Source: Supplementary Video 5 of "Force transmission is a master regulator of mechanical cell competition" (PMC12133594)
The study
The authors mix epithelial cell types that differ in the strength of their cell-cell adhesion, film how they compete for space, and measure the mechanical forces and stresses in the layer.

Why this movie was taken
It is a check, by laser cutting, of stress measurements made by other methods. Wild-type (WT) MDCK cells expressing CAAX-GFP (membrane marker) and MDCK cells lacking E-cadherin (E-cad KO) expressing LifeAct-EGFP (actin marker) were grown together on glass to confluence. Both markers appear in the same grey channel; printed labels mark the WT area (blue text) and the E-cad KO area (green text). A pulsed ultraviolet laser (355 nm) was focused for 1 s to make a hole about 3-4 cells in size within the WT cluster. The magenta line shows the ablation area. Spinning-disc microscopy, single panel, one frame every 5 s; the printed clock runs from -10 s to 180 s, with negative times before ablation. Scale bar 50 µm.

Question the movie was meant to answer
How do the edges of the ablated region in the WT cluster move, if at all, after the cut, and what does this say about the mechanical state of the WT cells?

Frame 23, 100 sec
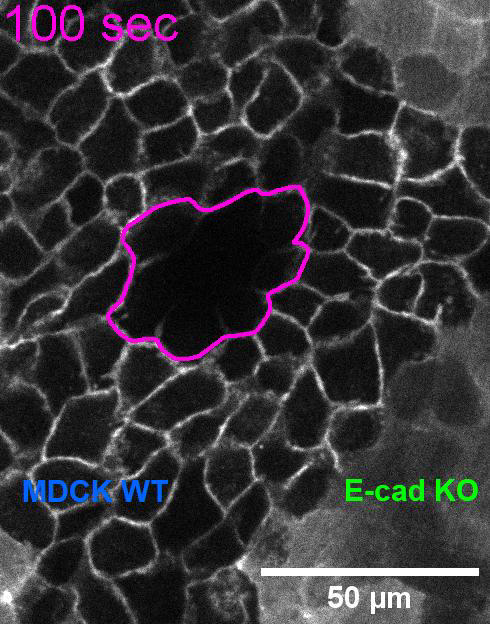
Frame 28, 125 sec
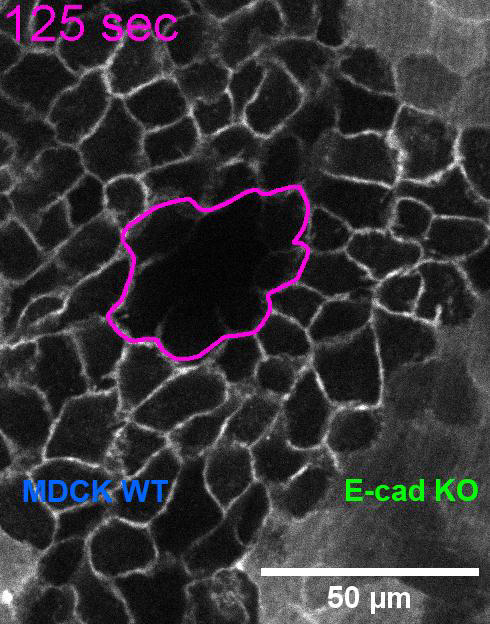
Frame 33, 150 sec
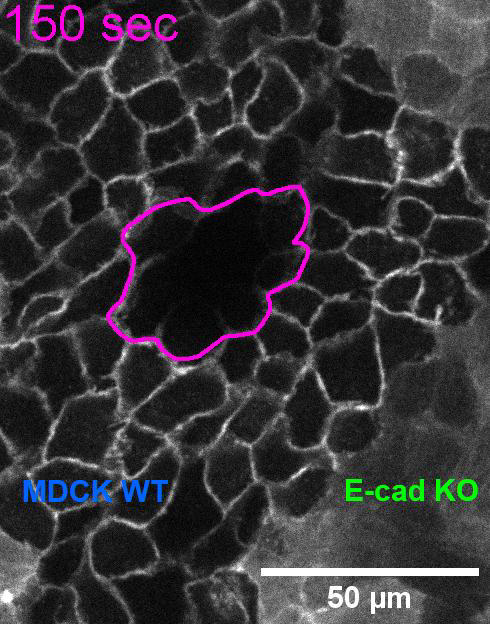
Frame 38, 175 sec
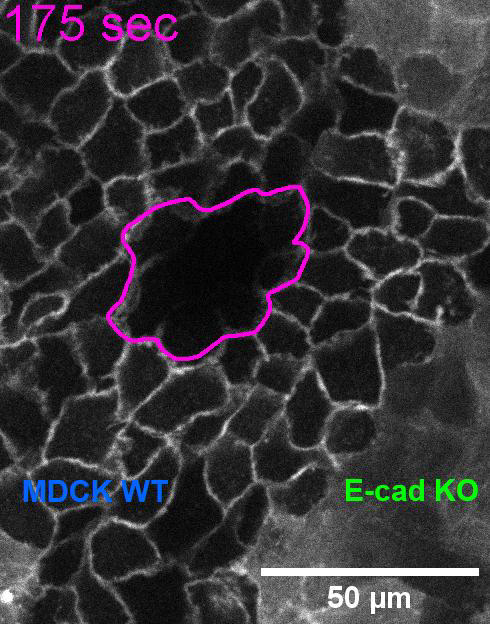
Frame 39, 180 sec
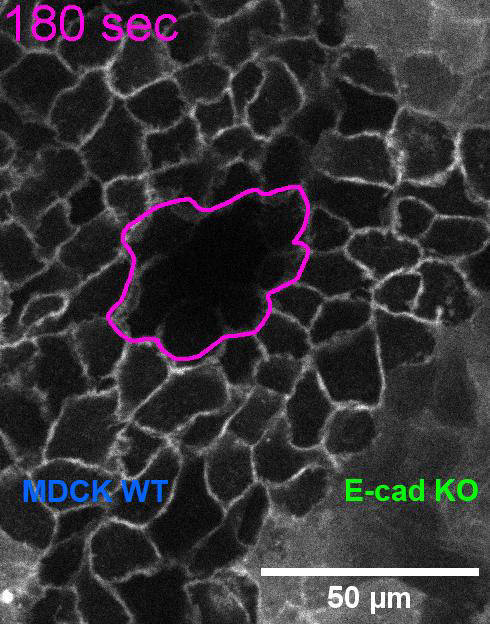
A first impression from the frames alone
WT neighbours enter the patch only after about 95 s, as thin sheets and mainly on the flank away from the KO cells. Seen: the WT rim stays at the ablation outline for about 90 s, then CAAX-GFP strips that follow the rim rather than old junctions advance about 2.5-3.5 µm by 180 s, while the rows behind follow weakly. Inference: release of stored compression should be fastest just after the cut, so the lag and thin scalloped form suggest lamellipodia triggered by damage, or compressed cells held back by remains of their dead neighbours. The side bias is unexplained and could reflect a stress gradient, cell polarity or uneven killing. The movie excludes neither active crawling nor slow passive expansion.

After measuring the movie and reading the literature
Neighbours creep late over a still-occupied laser patch
In one laser cut of a cell layer, neighbouring cells moved thin bands a few micrometres into the dark patch slowly and late, and the patch still held the outlines of its original cells, so this cut alone cannot tell squeezed cells expanding from cells crawling towards damage.

The tests that would settle the cause, an actin marker in wild-type cells, a z-stack, a viability dye, an inhibitor and repeat cuts, do not exist in this material. Everything below is one wild-type cut and one knock-out cut.

The first reader saw thin sheets entering after about 95 s, mainly on the side away from the knock-out cells. Bands do enter: the front gains at least 1 um after 75-90 s in 7 of 9 rim sectors, and half the brightening comes at 105-150 s in 10 of 10 sectors that brighten. But a start as late as 95 s holds for only 4 of those 10. The side bias comes from three of seven patch cells, one of them on the knock-out side. Similar bands form beside junctions all over the field, and earlier. The image also loses sharpness, so focal drift probably contributes; Video 6 stays sharp. The rim exceeds other cell margins only modestly: 0.23 against 0.105 of the margin filled, 7 against 30 cells, p = 0.036.

Neighbouring rows do not spring in. Behind the largest band they move 0.15 um. The upper rows, however, drift in gradually from 20-40 s, up to 0.93 um including field drift, which a slow release of compression would also give. A preference of bands for the wound-directed side (11 cells against 2) fails correction for 8 tests and is hinted at in distant cells too.

The more useful result is that the patch is not plainly an empty hole. Old junctions return in place, though the match peaks at 90 s and then falls. At equal depth the one enclosed wild-type cell stays dark while 6 of 7 rim-touching cells brighten clearly; yet only 4 of 13 old borders separate bright from dark sharply. Video 6 is cleaner: 6 of 6 rim-touching cells sampled regain label, the enclosed cell does not, and 5 of 6 hold their level to 90 s. I infer partial bleaching with largely closed membranes in those rim cells; central cells may be lysed. Neighbours facing resident cells need not expand, so weak prompt recoil says little about stress.

Basal lamellipodia under laser-hit MDCK cells are known (PMC7810754). What is left as new is the caution about this recoil test. The paper shows this cut in Extended Data Fig. 2d and reads it as compression. Its 15 wild-type values scatter around zero by my eye reading (p about 0.3), but differ from knock-out. Its separate stress maps are not touched by this. Crawling is my preferred reading at about even odds.

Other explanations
(1) Slow release of compression against friction and resident bodies (paper's reading), about 25%. For: upper rows move in gradually from 20-40 s, up to 0.93 um including drift. Against: -0.15 um behind the largest band; late half-time in 10 of 10 sectors.
(2) Focus drift exposing existing basal lamellae, about 20% as main cause, probable contributor. For: sharpness falls at all distances (0.12 to about 0.08) and cell interiors brighten; bands field-wide and earlier than at the rim; WT area in Video 6 stays sharp (0.081 to 0.078). Against: rim filling exceeds other cells, but only p = 0.036; KO texture gave no clear focal sign.
(3) Spread of unbleached label inside patch cells, about 5% for the bright bands: explains faint outlines and fill in some cells, not bands as bright as neighbours.
(4) Side bias from a stress gradient or KO-related polarity: under 10%. Three of 7 patch cells carry it, one of them on the KO-facing side; strips field-wide favour right/lower sides of junctions.

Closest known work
Nearest, opened: PMC7810754. MDCK neighbours of a cell hit by a 355 nm laser (10 nW, 7-10 s, stated not to permeabilise the membrane) send Rac1-linked basal lamellipodia under it while it is still in place; basal sealing by 30 min; spontaneous lamellipodia unrelated to apoptosis also exist there. Same: cell type, wavelength, thin protrusions under a resident cell. Left as new: that a multi-cell patch used as a recoil test of tissue stress keeps cell outlines, in 2 of 2 example movies. Opened: PMC4510701, crawling and purse-string with edge curvature in MDCK gaps, an ordinary reason for uneven advance, but in empty gaps over longer times. Opened: PMC8476025, fly pulsed-laser wounds with graded damage, some cells lysing minutes later and others surviving. Abstracts only: PMC8784505 (cryptic lamellipodia in MDCK), PMC3053312 (crawling closes MDCK wounds). My limited searches found no paper raising this point for MDCK recoil.

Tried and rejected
Optical flow: recovered 0.03 of a 0.73 um control shift, discarded. Inward/outward ring test: no values; replaced by per-cell permutation (first run, a check, gave no output). KO texture as focus gauge: inconclusive. Automatic segmentation of the KO patch merged and fragmented cells; replaced by hand-placed disks and line profiles. My earlier statement that label evens out within every patch cell was too wide: 3 of 6 by this measure. My earlier 'all seven rim cells recover' was too wide: 6 of 7, the seventh barely. Whether the Video 6 retraction gap is empty could not be decided.

